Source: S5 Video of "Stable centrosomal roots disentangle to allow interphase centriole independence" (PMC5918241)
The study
The author uses live imaging, genome editing and cell fusion in cultured human cells to study how the two centrioles of a centrosome are positioned relative to each other between divisions, and the fibres made of the protein rootletin that are associated with them.

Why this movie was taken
Images of fixed cells give centriole spacing at only one moment, so centrioles were followed in single living cells of several types. This one shows human retinal pigment epithelium (RPE) cells, with no drug treatment mentioned. GFP-Centrin1 (green) marks the centrioles; the paper does not say what the weaker, diffuse green signal is. Single panel, one colour. Each frame is a maximum-intensity projection of a 3D confocal stack, one every 24 min; the file has 22 frames, some possibly repeated. No clock or scale bar is printed. Rootletin is not shown.

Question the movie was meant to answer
How are the GFP-Centrin1-marked centrioles arranged relative to each other in a living cell, and does this arrangement stay the same or change over several hours?

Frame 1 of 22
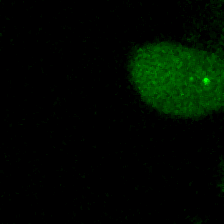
A centrosome in a non-dividing human RPE cell holds two centrioles, small microtubule cylinders with centrin inside their distal lumen, so GFP-Centrin1 marks each one as a spot. From other work, the older mother and younger daughter disengage around the end of mitosis. They are then usually kept about a micron apart by a linker whose fibres contain rootletin, and fewer than one RPE1 cell in ten has them more than 2 µm apart (PMC4441491), while microtubules and motors push and pull on them. The linker is dissolved before the next mitosis so that two spindle poles can form. Because rootletin is not shown here, the linker can only be inferred from how the centrioles move.

The cell shows a smooth, rounded end that runs out of the field. The diffuse GFP-Centrin1 filling it is probably free protein throughout a thick cell body, since no separate nuclear outline is visible; shape alone does not give the cell-cycle stage. Two foci lie over this body, separated by about a fifth of its width, but the brighter one carries four to five times the signal of the other. That is a large imbalance for a mother and daughter, so the bright focus may well be both centrioles, unresolved, and the faint one an aggregate or other centrin-containing particle. A wide pair with one weak centriole is still possible, and projection hides depth. Whether a faint partner stays with the bright focus over the coming hours will test this.

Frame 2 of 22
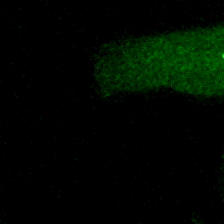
The cell pushes out a front while its centrosome moves the opposite way, toward the hidden rear, within 24 minutes. The rounded end has become a longer band with a dim, blunt tip that has advanced by nearly half the original body width, while the GFP-Centrin1 focus has moved back and sideways by a similar distance. A faint patch, probably part of another cell, stays in place, so this is not simply a shift of the field, while another beside the body disappears, probably because a neighbouring process withdrew. Actin-driven protrusion probably extends the tip, whose dimmer signal suggests a thinner layer of cytoplasm, and the rest of the body changes shape with it. Microtubule forces or cell-body flow could have carried the centrosome back.

The bright focus now sits at the edge of the field and is partly cut off. No distinct faint focus remains on its inner side. If the faint one was a centriole, it may have swung round out of view, merged with its partner in projection, or dimmed; if it was an aggregate, it has dispersed or moved away. Centriole linkage cannot be judged here.

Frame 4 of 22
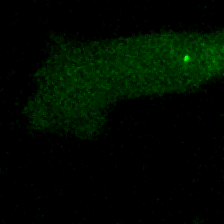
The cell is migrating and spreading a broad leading lamella, with its centrosome following. The blunt end of the band has advanced at a similar pace over both 24-minute steps and fanned out into a thin, dim sheet with a concave flank, as expected if actin polymerization pushes the front while contractile edges pull the sides in. Free GFP-Centrin1 fills this sheet, so the diffuse signal includes cytoplasm.

The centrosome has reversed and now moves the same way as the front but has covered only about half its distance, so it is not simply glued to the leading edge; microtubules, dynein and cell-body flow probably set its position. Now well inside the field, it is one compact, slightly elongated focus, and no separate faint partner accompanies it. The two centrioles are probably too close to resolve or stacked in depth, which fits a linked pair, though one could be out of view.

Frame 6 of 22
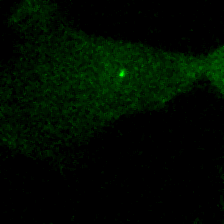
The cell is moving its body forward behind the lamella, carrying its centrosome with it. The front fans out to both sides and runs out of the field, while the rear tapers to a narrow neck, probably through actomyosin contraction and rear retraction. A brighter region lies beyond the neck; it could be this cell's thicker tail, a touching neighbour or a sister cell, since no boundary settles it.

The centrosome moves steadily forward over both 24-minute steps. Where the front is still in view it advances only about half to two thirds as far as the centrosome, the reverse of the earlier lag, so the centrosome is now catching up as the body flows into the spread lamella.

Through this transport the GFP-Centrin1 focus stays compact but becomes clearly elongated, with a bright part and a dimmer lobe whose axis hardly turns. This looks like two centrioles barely resolved, staying together as a unit. That fits a physical link, but shared microtubule forces could also keep them close, and separation in depth is hidden.

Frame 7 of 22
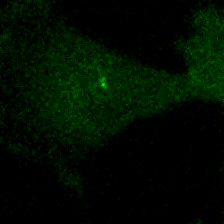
The cell keeps moving forward and now also swings sideways, with its centrosome going along. Both flanks of the body shift the same way as the GFP-Centrin1 focus while a faint neighbouring patch stays put, so this is cell movement. One side of the front has also pushed out a thin lobe, probably an actin-driven protrusion.

The two centrioles are now easier to tell apart: the focus is longer, with two touching lobes of more similar brightness, and its axis has tilted the other way. The pair has probably rotated or tipped more into the imaging plane, though a slight real separation is also possible. Either way they remain neighbours during transport, as a flexible tether would allow.

The rear neck has widened rather than narrowed, which weakens my rear-retraction reading. The brighter region beyond it has grown into a broad mass with its own edge, moving toward this cell, more like an adjoining cell than a tail, though no boundary is resolved.

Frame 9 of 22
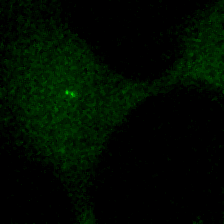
The two centrioles are still travelling as a pair, but their arrangement is flexible. Their GFP-Centrin1 signals first merge into one bright, compact focus, then appear as two spots with a narrow gap, the clearest resolution of the pair so far. Centre-to-centre distance is about what the two lobes showed before, while the axis has turned by about 60°, toward the direction of travel. The pair has therefore probably pivoted, passing through a closer or depth-tilted arrangement; projection cannot tell these apart. A slack tether pushed by microtubule forces would allow this, and nothing yet suggests lasting separation.

Meanwhile the centrosome advances by similar amounts in both steps as the cell body moves on. The side lobe lengthens until it leaves the field, probably by actin-driven protrusion. The rear neck thins to a narrow strand, so its earlier widening was temporary and rear narrowing is supported again. The strand still reaches the adjoining mass, so a cell contact or a remaining link between sister cells is possible.

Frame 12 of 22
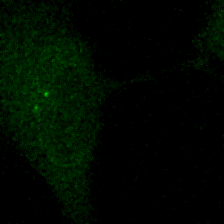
The two centrioles have moved apart while still travelling forward with the cell body. The distance between the GFP-Centrin1 spots rises slightly, about doubles in the next 24-minute step, then changes little, ending nearly three times wider. In the fast step the leading centriole advances about twice as far as the trailing one, so they are no longer moving as a tight unit. Their axis keeps turning the same way throughout, so pivoting continues. Tilt out of depth could add to the apparent widening, but small spacings in most earlier frames make real separation more likely. My remark that nothing suggested lasting separation needs revising: the linker may have slackened, stretched or opened under microtubule forces. The cell stays spread, with two resolved spots, so nothing here shows mitotic entry.

The rear is also retracting: the strand toward the adjoining mass thins to a faint, interrupted thread as that mass recedes, though actual breakage is not certain. The side lobe thickens, probably as cytoplasm moves into it.

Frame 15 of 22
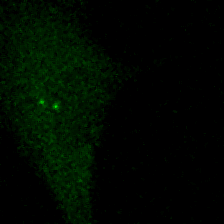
The two centrioles stay apart but stop separating, while their pivoting reverses direction. The distance between the GFP-Centrin1 spots rises slightly, holds, then falls to a little below its starting value, and the axis turns back by roughly 70°, opposite to its earlier rotation. Most of this turn comes in the middle 24-minute step, when the centriole nearer the rear swings around while its partner barely moves, assuming identities persist between frames. Microtubule forces are probably acting on each centriole separately. The bounded spacing fits a slack or lengthened tether, or balanced forces without one; depth changes could account for part of the variation.

Forward travel of the centrosome has paused, with a slight drift rearward. Meanwhile the rear strand, at first still a thread reaching the receding mass, ends free one step later and shortens to a broad, faint stub as the body's rear flank widens, probably because the tail's cytoplasm is drawn in after its attachment released, although the moment of breakage is not seen.

The two spots become similarly bright, so brightness is a poor guide to which centriole is the mother.

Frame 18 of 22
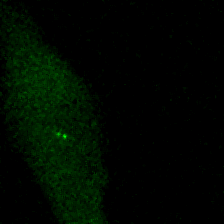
The two centrioles have come back together after hours apart, so their separation was reversible. The gap between the GFP-Centrin1 spots first widens by about a quarter, then more than halves within one 24-minute step, and ends at a little under half its starting value. In that fast step the centriole farther from the side lobe moves more and closes in on its partner, if identities persist. My earlier suggestion that separation might be lasting was too strong. A stretched tether recoiling could explain this, or motors drawing the pair together along overlapping microtubules, as the kinesin KIFC3 is reported to do in interphase (PMC9597181); tilt into depth may contribute, but the closer spacing persists through two frames.

The cell is also repolarizing. The old front withdraws, the rear stub is absorbed, and the far end of the body narrows as the side lobe broadens. The centrosome travels steadily toward that lobe, probably carried by cell-body flow and dynein pulling on microtubules. The pair closes up during this travel, whereas it opened during earlier travel, so movement alone does not set its spacing.

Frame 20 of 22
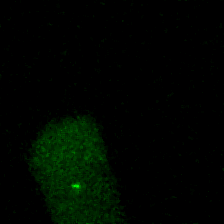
The cell has committed to its new direction and pulled in its tail. Over the first 24 minutes the narrow, dim rear draws in and the side lobe, now the front, widens, while the centrosome already moves forward faster than before. In the next step the rear snaps in, ending as a blunt, rounded edge with stronger diffuse GFP-Centrin1, as expected if rear adhesions let go, actomyosin contracts and cytoplasm piles into a thicker body. The centrosome speeds up again by about half, but covers only a little over a third of the rear's distance, so the rear closes in on it; it is not simply dragged by the tail.

The two centrioles stay paired through this contraction. Their spacing widens slightly, then falls to the point where the spots nearly touch, while their axis swings about 20° one way and then back by about 35°. This supports reversible separation and suggests a flexible connection, or converging microtubule forces, holding them close. Tilt into depth could explain part of the last shortening.

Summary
A centrosome's two centrioles are usually kept close by a linker with rootletin fibres (known from other work) while microtubule forces move them. Here one migrating RPE cell, with no sign of mitosis while in view, carried its centrioles along while their spacing changed.

At 0 h a bright focus and a much fainter one lay over a rounded cell end; the bright one was strong enough to be both centrioles, the faint one weaker than a single centriole is later. The cell then pushed out a front while the centrosome first moved back, and by 1.2 h, with a lamella advancing, one compact focus followed it. As the body moved up, the pair elongated, pivoted and resolved into two close spots at 3.2 h. Their spacing doubled between 3.6 and 4.0 h and by 4.4 h had nearly tripled. It stayed wide through 6.0 h, as forward travel paused, pivoting reversed and the rear strand shrank to a stub. By 6.4 h, as the cell repolarized toward its side lobe, the centrioles had come back together, and at 7.6 h they nearly touched after the tail snapped in. They were still close at 8.0 h, then left the field. A flexible tether or balanced microtubule forces could explain this; neither is shown.

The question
The arrangement is not fixed. The centrioles sit close together (frame 9), move about three times farther apart for some two hours (frames 11 to 16), then return to close spacing (frames 17 to 21), while their axis repeatedly turns in both directions. They stay in the same cell region throughout, so their separation is bounded and reversible.

The movie answers this clearly for change over hours in this cell, but only partly for exact arrangement. Projection hides depth, there is no scale bar, 24-minute sampling misses fast motion, and frames 1 to 4 do not resolve the two centrioles. One cell cannot show how common this is, and rootletin's role is not tested. In RPE1 cells lacking the linker protein C-Nap1, average spacing rises only from about 1 to 2.5 µm, and microtubules hold the pair near each other (PMC4441491), so bounded spacing alone does not prove an intact linker.

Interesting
1. The pair opened during one migration phase and closed during repolarization, before the tail retracted. Cell-shape changes may shift the forces on centrioles. The sequence is clear, the causal link weak. Test: track centrioles in 3D on micropatterns that confine cells, with myosin, dynein, KIFC3 or microtubule inhibition.

2. In one step (4.8 to 5.2 h) one centriole swung about seven times as far as its partner; in the fast opening and closing steps the difference was only about 1.5-fold. The single large swing recalls earlier reports of a mobile daughter and steadier mother in G1, but identities are assumed and brightness does not settle them. Test: image every minute or faster with a mother-specific appendage marker such as CEP164, with and without rootletin.

3. A thinning strand reached an adjoining mass until the pair was already apart, and ended free by 5.2 h. It could be a retraction fibre, a cell contact or a bridge between sisters, the last placing the cell in early G1; centrioles are known to separate during cytokinesis in other epithelial cells (PMC2893098). I am unsure which. Here the centrioles parted before the strand's loss. Test: film from the preceding mitosis with membrane, midbody and cell-cycle markers, asking whether centriole spacing depends on the strand.

